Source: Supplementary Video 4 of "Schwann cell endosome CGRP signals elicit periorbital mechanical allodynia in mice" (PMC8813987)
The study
The authors ask which cells CGRP acts on in the periphery to cause facial pain in mice, and where in the cell its receptor (CLR/RAMP1) signals, using mice, cultured Schwann cells and HEK293T cells.

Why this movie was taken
It is one of a set following labelled CGRP in live primary human Schwann cells under different pretreatments; here cells were preincubated for 30 min with Dyngo4a (30 µM), a dynamin inhibitor used to test endocytosis. Confocal imaging, one image every 15 s. Left panel: TAMRA-CGRP alone (red, fluorescent peptide). Right panel: the same field, TAMRA-CGRP merged with Rab5a-GFP (cyan, early endosome marker). The printed clock runs from -2:00 to 30:00 min; the protocol is a 2 min baseline, then TAMRA-CGRP is added (1 µM in the label and methods; a figure legend says 100 nM) and imaged for 30 min. Scale bar 20 µm. A white circle seen late in the movie is an annotation the paper does not explain.

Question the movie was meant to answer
In cells treated with Dyngo4a, where is TAMRA-CGRP found over 30 min, and does it coincide with Rab5a-GFP endosomes?

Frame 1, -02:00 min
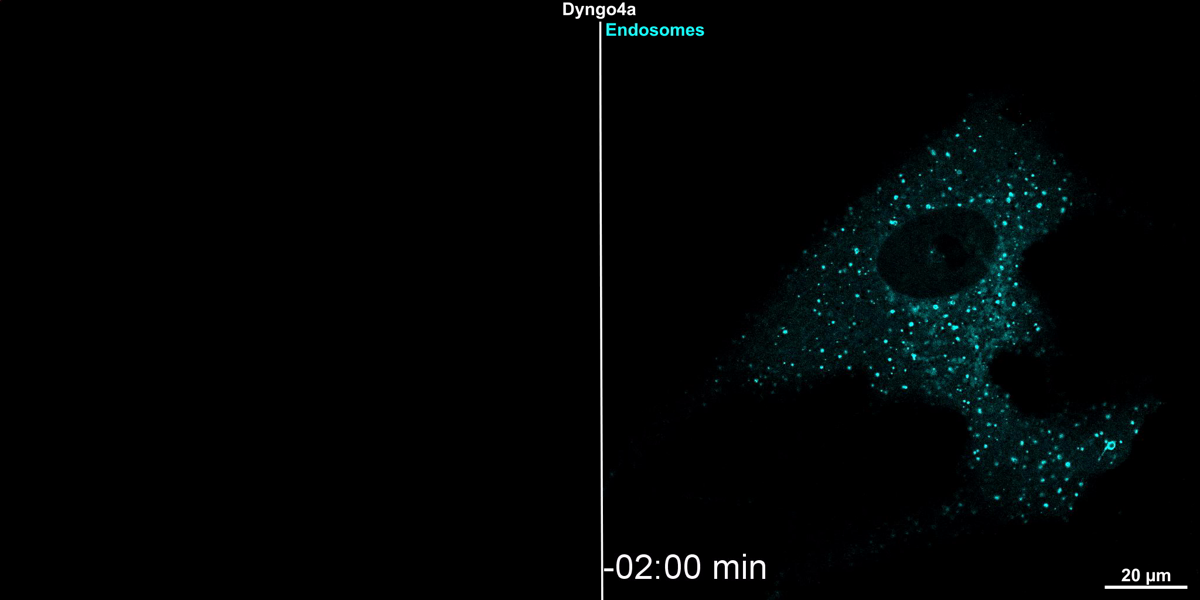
This human Schwann cell carries two things to follow: the CGRP receptor, a complex of the G-protein-coupled receptor CLR with RAMP1, and the early endosomes that could take it in. From other work, CGRP binding at the plasma membrane activates Gs and raises cAMP; β-arrestins then guide the receptor into clathrin-coated pits, dynamin cuts the pits free, and the vesicles fuse with Rab5-positive early endosomes, where the receptor can keep signalling. Dyngo4a should block the cutting step, so the test is whether TAMRA-CGRP stays at the surface or still reaches Rab5a endosomes.

The cell is now at baseline, already exposed to Dyngo4a but not yet to peptide, and the TAMRA panel is empty, so later signal there can be attributed to added ligand. Rab5a-GFP marks many separate puncta throughout the cytoplasm and out into the lower lobe, a few resolving as small rings, as expected if Rab5a coats the endosome's outer membrane. A hazier pool between them is probably cytosolic Rab5a, and the nucleus largely excludes it. The early endosome population therefore persists after 30 minutes of inhibitor, but this does not show whether dynamin is blocked, since existing endosomes can remain without new uptake.

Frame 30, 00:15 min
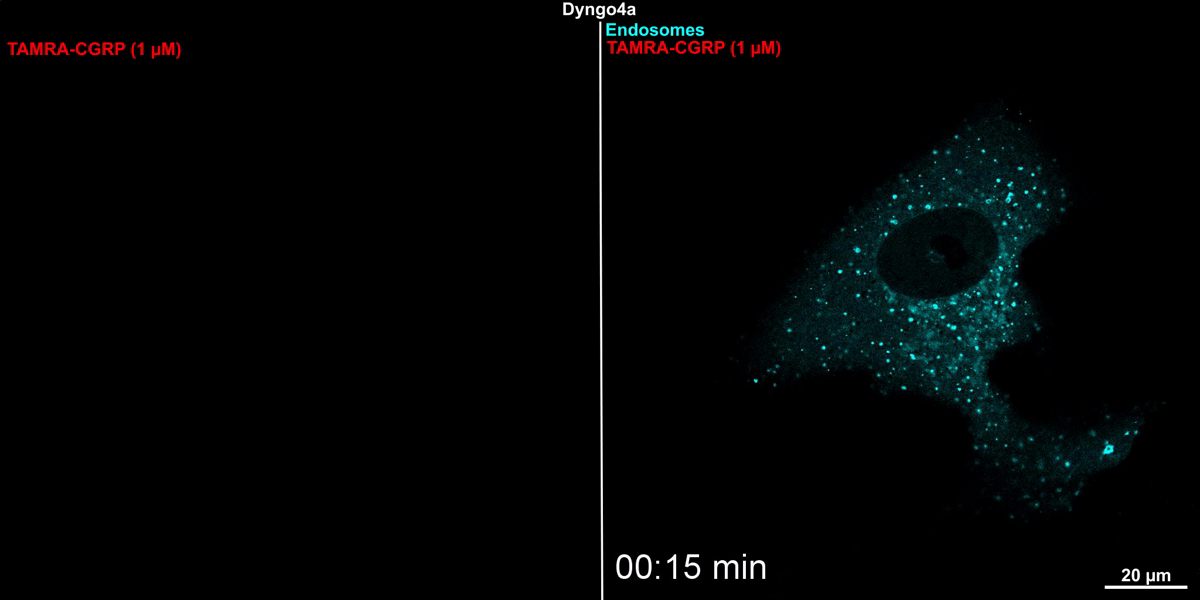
CGRP has nominally been in the dish for 15 seconds, but the Schwann cell shows no detectable TAMRA-CGRP at its surface or in its endosomes. This is too early to credit Dyngo4a: the peptide must first mix through the medium and bind enough CLR/RAMP1 to be seen, and dynamin acts only after that.

The early endosomes are the active part of this interval. A large Rab5a ring in the lower lobe sends out a thin, straight tubule that grows over the first 45 seconds until its tip lies about 6 µm from the ring's centre, then shortens from about -0:30 to a stub by 0:15. Such tubules sort membrane for recycling. In HeLa cells the dynamin inhibitor dynasore stops them being cut off early endosomes (PMC3091875), so a tubule that draws back without visibly releasing a carrier would fit blocked dynamin. It all precedes visible peptide, so CGRP did not trigger it.

The lobe and the cell's thin outer processes fade at the same time while perinuclear puncta stay sharp. The focal plane has probably risen, and may hide part of the tubule.

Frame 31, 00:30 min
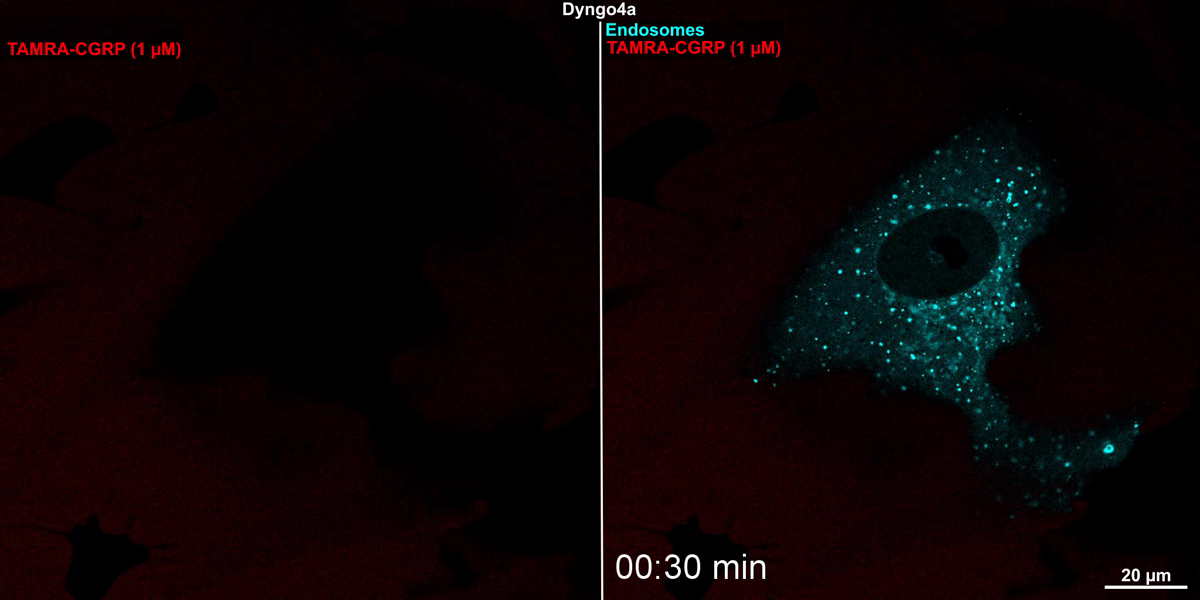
TAMRA-CGRP has now reached the Schwann cells, but as free peptide in the medium: between 15 and 30 seconds a diffuse haze fills the space around them, while the Rab5a-GFP cell stands out as a dark silhouette. The plasma membrane is therefore keeping the peptide out, and neither the cytoplasm nor the nucleus shows leakage. Other dark shapes without Rab5a-GFP are probably untransfected neighbours that also exclude it.

This supports slow delivery as the reason for the empty panel at 15 seconds, so receptor exposure in this field effectively begins now. No rim stands out at the cell edge, so any CGRP bound to CLR/RAMP1 is still too sparse to see against the free peptide. The haze is uneven, perhaps from incomplete mixing or uneven illumination.

Rab5a endosomes remain separate puncta without TAMRA signal, and the large one in the lower lobe is still a ring. Dyngo4a cannot be credited yet, because even unimpeded uptake would barely have started.

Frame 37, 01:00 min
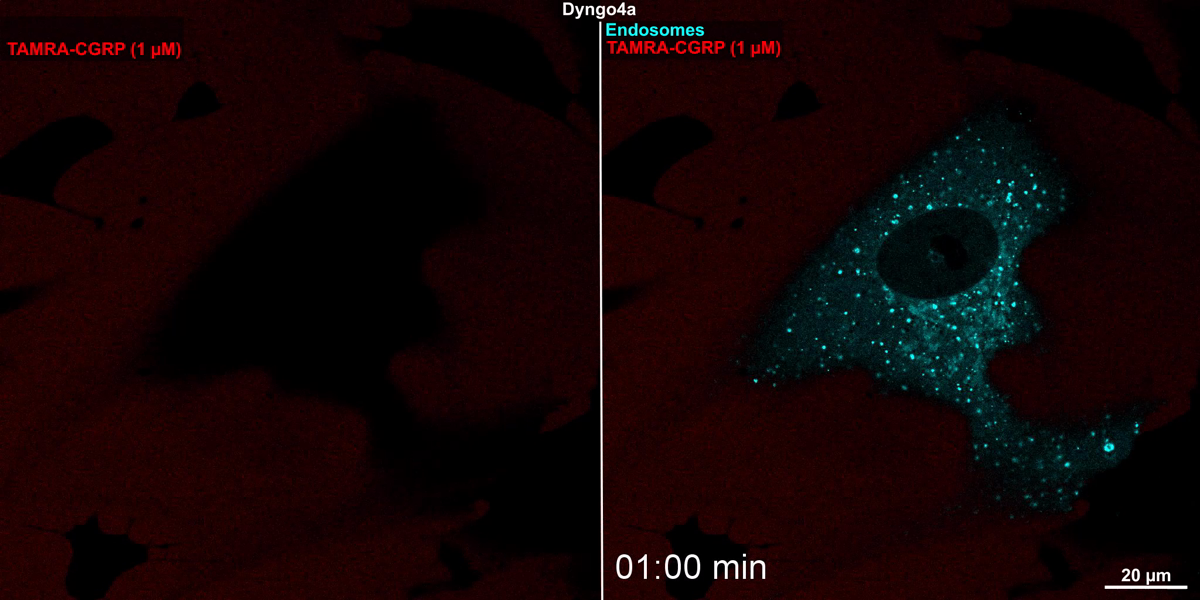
The Schwann cell is now bathed in more CGRP but still shows none captured: the haze of free peptide strengthens through 45 and 60 seconds and spreads more evenly, filling the space beyond the cell's upper end. That fits continued mixing and makes incomplete mixing the likelier cause of the earlier unevenness. Neighbours without Rab5a-GFP stand out more sharply as peptide-free silhouettes, so their membranes also remain intact barriers.

The labelled cell's edge fades gradually into the haze with no bright rim. Its sloping margin probably shares the optical section with medium, which could hide sparse peptide bound to CLR/RAMP1. Receptors may already be occupied and signalling through Gs, but this movie cannot show that.

Rab5a endosomes remain separate and without TAMRA signal. Puncta in the lower lobe look slightly crisper again, supporting a focus shift rather than Rab5a loss as the reason they faded. After about half a minute of visible exposure, absent uptake still cannot be credited to Dyngo4a.

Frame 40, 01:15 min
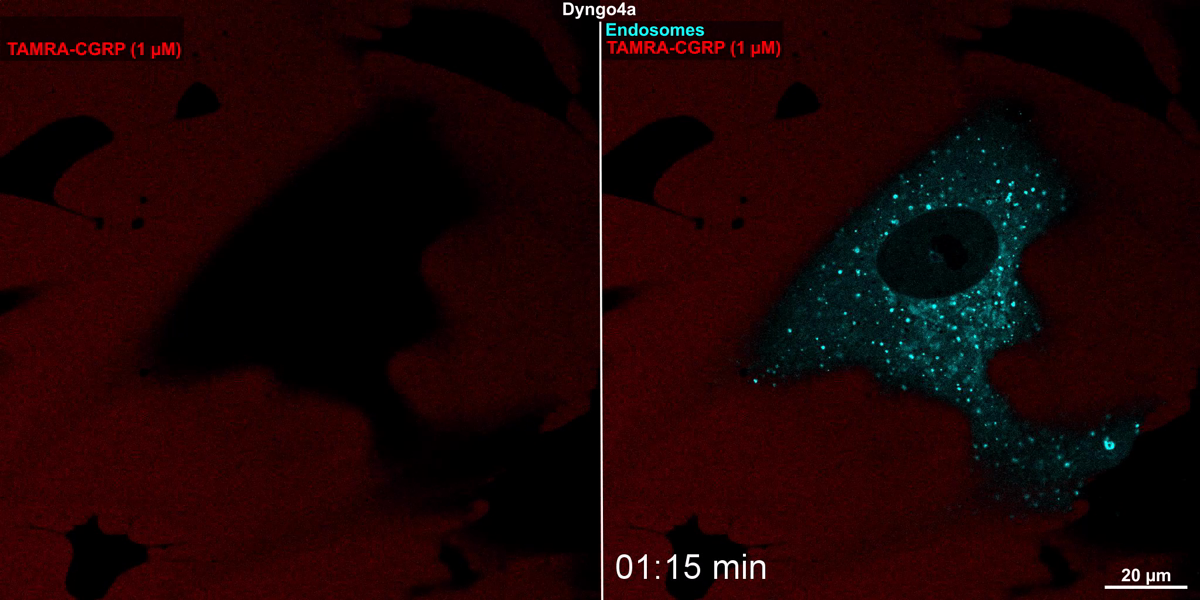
The Schwann cell meets a clearly stronger pool of free CGRP, yet shows none captured. TAMRA-CGRP rises more over these 15 seconds than in the step before, so delivery had not levelled off at one minute. CGRP typically binds CLR/RAMP1 with nanomolar affinity, so at either stated dose the surface receptors are probably filling quickly, and extra peptide may now brighten the medium more than it adds to occupancy. The cell margin still grades into the medium without a rim, and its interior stays dark, so the membrane remains a barrier as the outside concentration climbs.

Most Rab5a endosomes in the cell body hold their positions, with only small shifts, and none carries TAMRA signal. The large ring in the lower lobe now has a small projection, perhaps a tubule or a neighbouring vesicle; one frame cannot distinguish them. Nearby puncta soften again, consistent with continuing focus drift. It remains too early to credit Dyngo4a.

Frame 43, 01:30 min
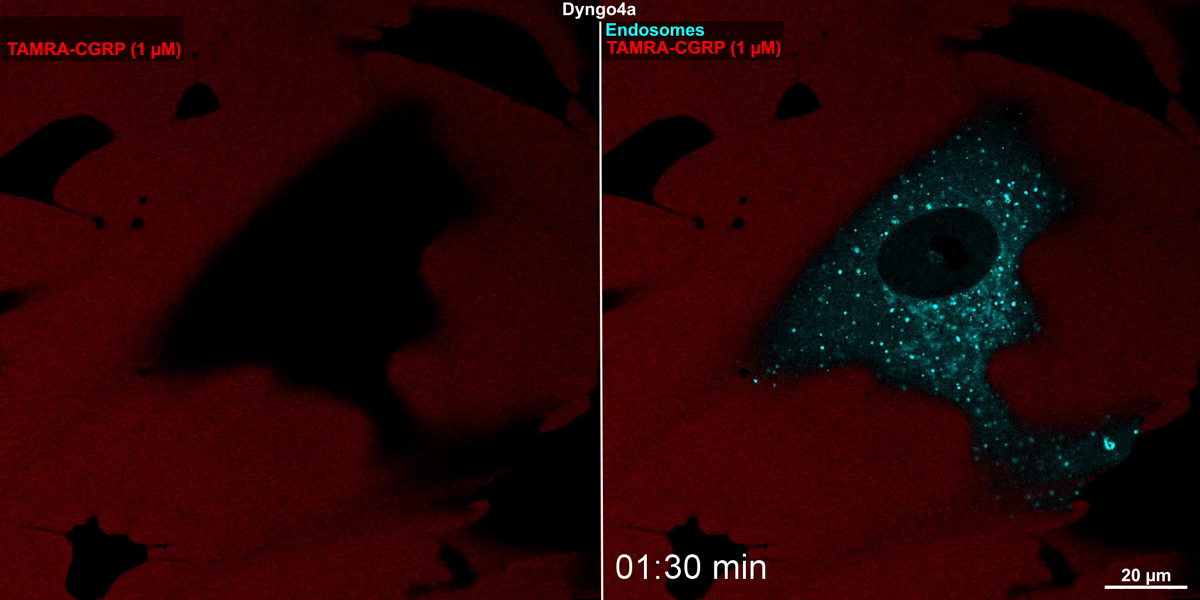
The pool of free CGRP around the Schwann cell rises by another large step, so delivery is still under way at 90 seconds. The cell still captures none that can be seen: its interior and nucleus stay dark, and its margin has no rim brighter than the medium. The silhouette looks slightly narrower at the pointed end and along the lower lobe. The brighter medium, and probably a slightly higher focal plane, can explain this over the thin sloping edges without cell retraction.

Perinuclear Rab5a endosomes mostly hold their places and carry no TAMRA signal. A few faint puncta now accompany the bright one at the pointed end; they may have moved there or entered the plane, and without TAMRA they are not evidence of CGRP uptake. The large lower-lobe ring keeps its projection, making a chance passing vesicle less likely and an attached tubule or docked endosome more plausible. With only about a minute of visible exposure, Dyngo4a's effect remains untested.

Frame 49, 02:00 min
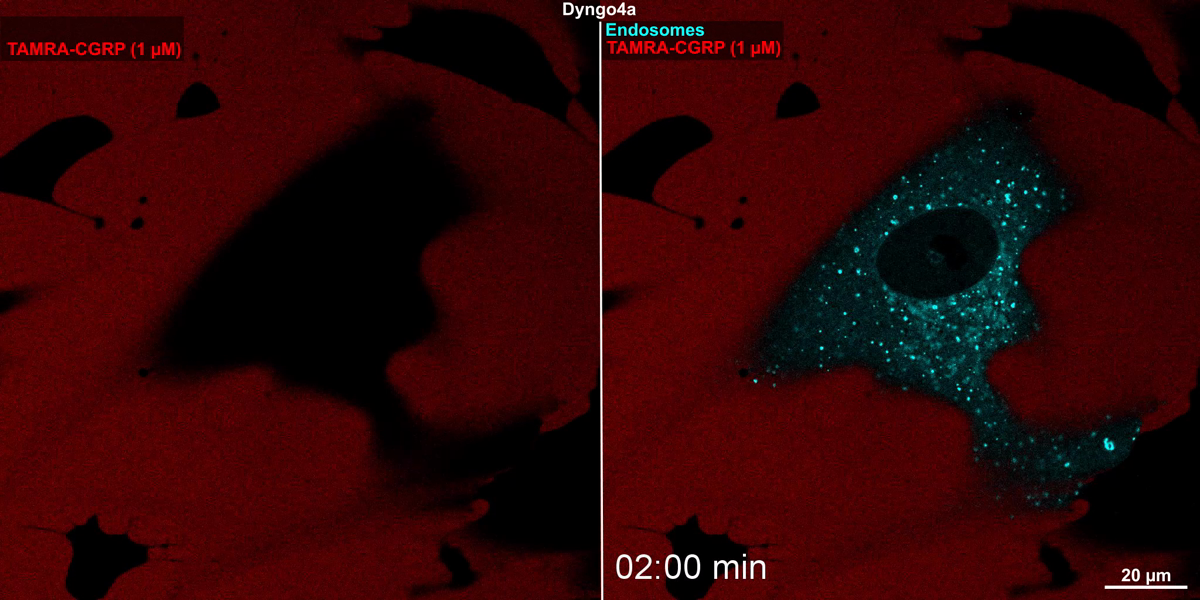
The pool of free CGRP around the Schwann cell is still growing, but more slowly: TAMRA-CGRP rises only modestly over these 30 seconds, so delivery may be nearing a plateau. The membrane keeps the cytoplasm and nucleus dark against this brighter medium, and no rim of bound peptide stands out at the cell edge.

The two possible sites of captured CGRP are now unequally visible. Peptide on surface CLR/RAMP1 must compete with the bright medium beside it, whereas concentrated peptide in an endosome should show against the dark interior. None does, so any internalised CGRP is below what this display can show.

Perinuclear Rab5a endosomes mostly keep their places, and the large lower-lobe ring retains its projection, favouring a stable attachment over a brief encounter. After about 90 seconds of visible exposure, empty endosomes could reflect either Dyngo4a or the normal delay before uptake becomes detectable.

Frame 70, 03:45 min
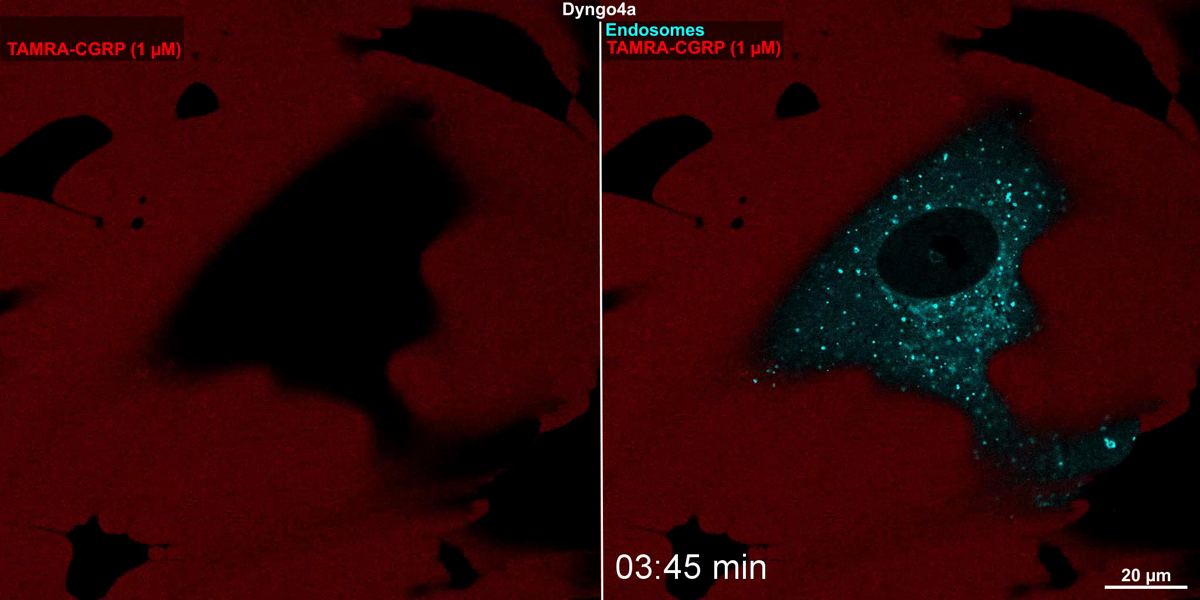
The pool of free CGRP around the Schwann cell has peaked and begun to thin: TAMRA-CGRP is highest at about 2:15–2:45 and is about 14% lower by 3:45, so the levelling suspected earlier was brief. The peptide was probably delivered as a concentrated front that is now spreading through the dish. The cytoplasm stays dark, and no Rab5a endosome carries detectable peptide after just over three minutes of visible exposure. In other cells CGRP receptors typically internalise over several minutes, so this is compatible with Dyngo4a blocking uptake but cannot yet establish it.

One tiny body just beyond the cell's pointed end did change. It excluded peptide at 2:00, but by 2:15 its dark profile was gone, and a spot slightly brighter than the medium persists there. It was probably a membrane bleb or fragment that ruptured, leaving peptide stuck to its remains; it could also have moved away from a peptide-binding patch. Its position outside the main cell body, beside rather than on the nearby Rab5a puncta, argues against endosomal delivery. The large lower-lobe ring keeps its projection.

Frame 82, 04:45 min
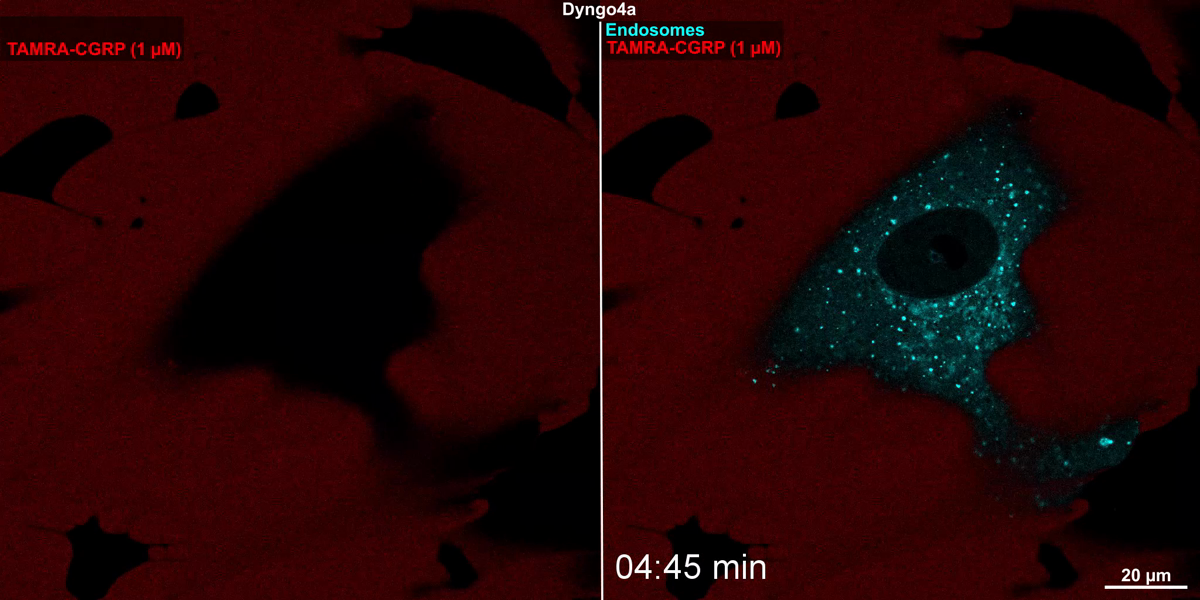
The Schwann cell still admits no detectable CGRP to its interior after more than four minutes of visible exposure, while the free peptide outside keeps thinning to about 30% below its peak. This silence is becoming more informative about Dyngo4a, but in this cell alone slow uptake or too few receptors would look the same.

The only candidate for captured peptide is at the pointed end, where a second faint TAMRA-CGRP spot on the cell margin persists in every frame alongside the one just outside. Its persistence argues against noise. It could be peptide held at the membrane, perhaps in pits that cannot pinch off, or peptide stuck to debris. Rab5a puncta lie close by, but overlap is not clear enough to call this endosomal delivery.

In the lower lobe, the large Rab5a endosome keeps a small lumen, but between about 4:15 and 4:45 its short arm swings round to point along the lobe. An arm that turns with the ring instead of drifting away is probably a thick tubule or a firmly docked endosome. It carries no TAMRA, so CGRP cargo is not implicated.

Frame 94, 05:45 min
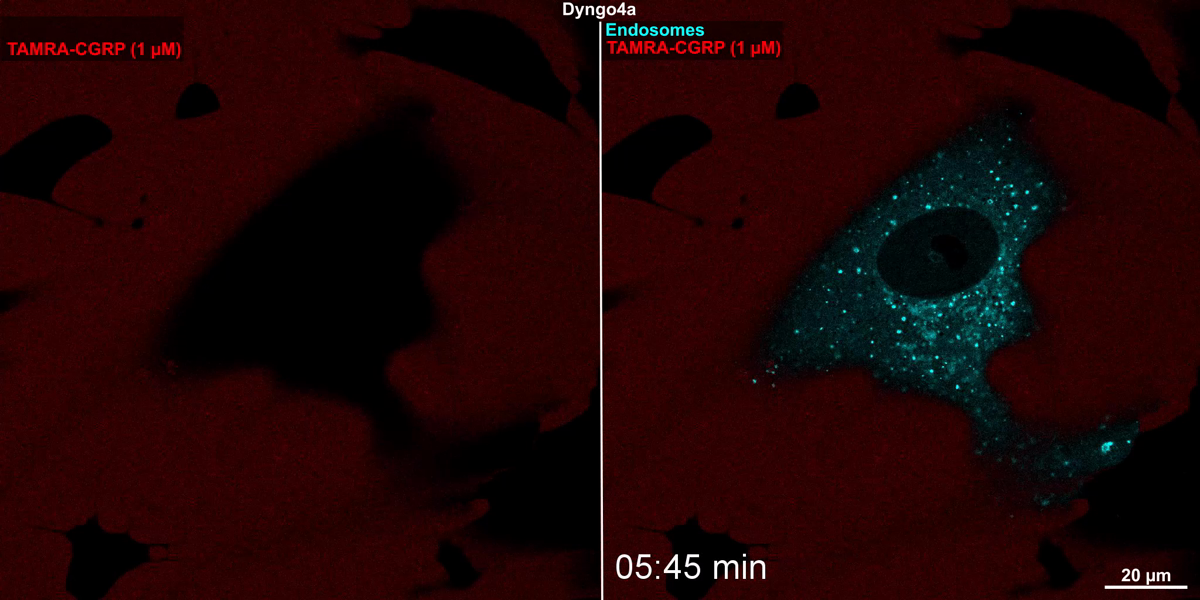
Free CGRP around the Schwann cell goes on falling steadily: TAMRA-CGRP in the medium loses nearly a fifth over this minute, continuing the decline that began before three minutes. The added peptide is probably still spreading through the dish, although adsorption to surfaces or bleaching could contribute. Uptake by this cell is an unlikely cause, because its cytoplasm stays dark and its Rab5a endosomes show no clear TAMRA signal after about five minutes of visible exposure.

At the pointed end, the faint TAMRA spots persist and stand out slightly better as the medium dims. That suggests peptide held locally rather than a pocket of medium, but not whether CLR/RAMP1 holds it. The nearby Rab5a puncta still lie mostly beside it, so delivery into endosomes is not shown.

In the lower lobe, the large Rab5a endosome still shows a dark lumen, and its arm curves away from it and turns again by 5:45. The two parts move as one body, as a tubulating endosome would.

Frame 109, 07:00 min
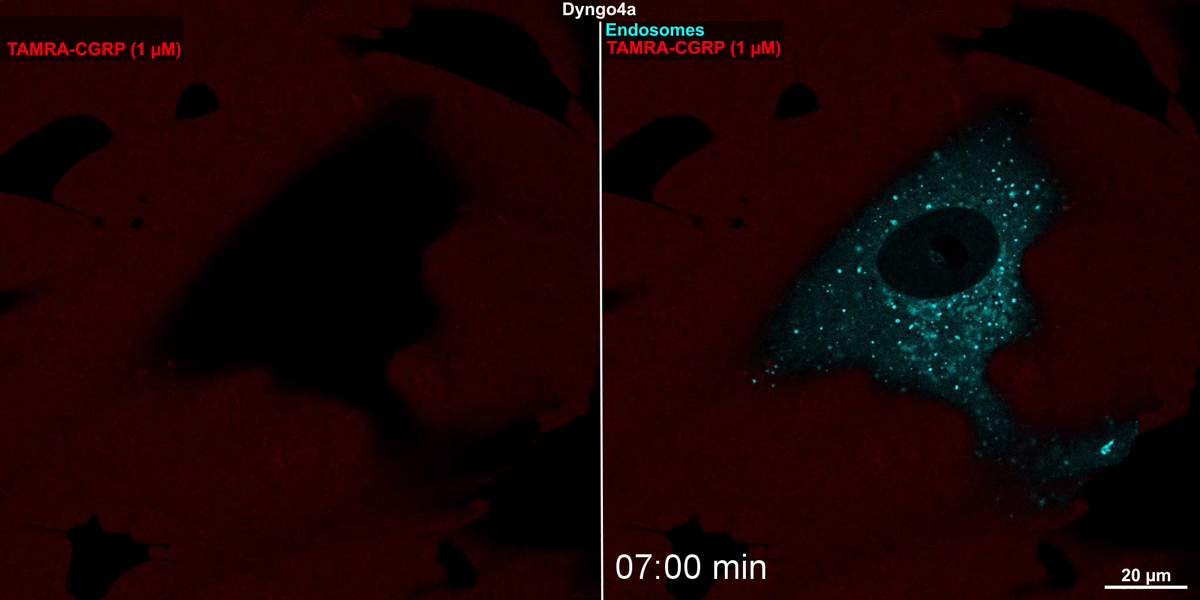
The Schwann cell still lets no detectable CGRP inside, even as the free peptide around it keeps thinning: TAMRA-CGRP in the medium falls by about a fifth through this interval, while Rab5a-GFP stays about as bright, so a general loss of detection is unlikely. Bleaching, raised earlier, is now a weaker explanation because free peptide should exchange with fresh medium between frames. Continued spreading through the dish, or adsorption, fits better.

The dimmer medium makes bound peptide easier to see. The faint spots at the pointed end persist, and a TAMRA cluster begins to stand out in the labelled cell's concave side, just beyond its edge. This may be peptide on thin neighbouring cells or the substrate. No continuous rim has emerged.

Most Rab5a endosomes make small local shifts and remain free of clear TAMRA after about 6.5 minutes of visible exposure, compatible with Dyngo4a blocking uptake. The large lower-lobe endosome changes most: its arm lengthens, taking the whole body from about 3.5 to 4.5 µm. That looks like a tubule being drawn out again, this time away from where the first one lay.

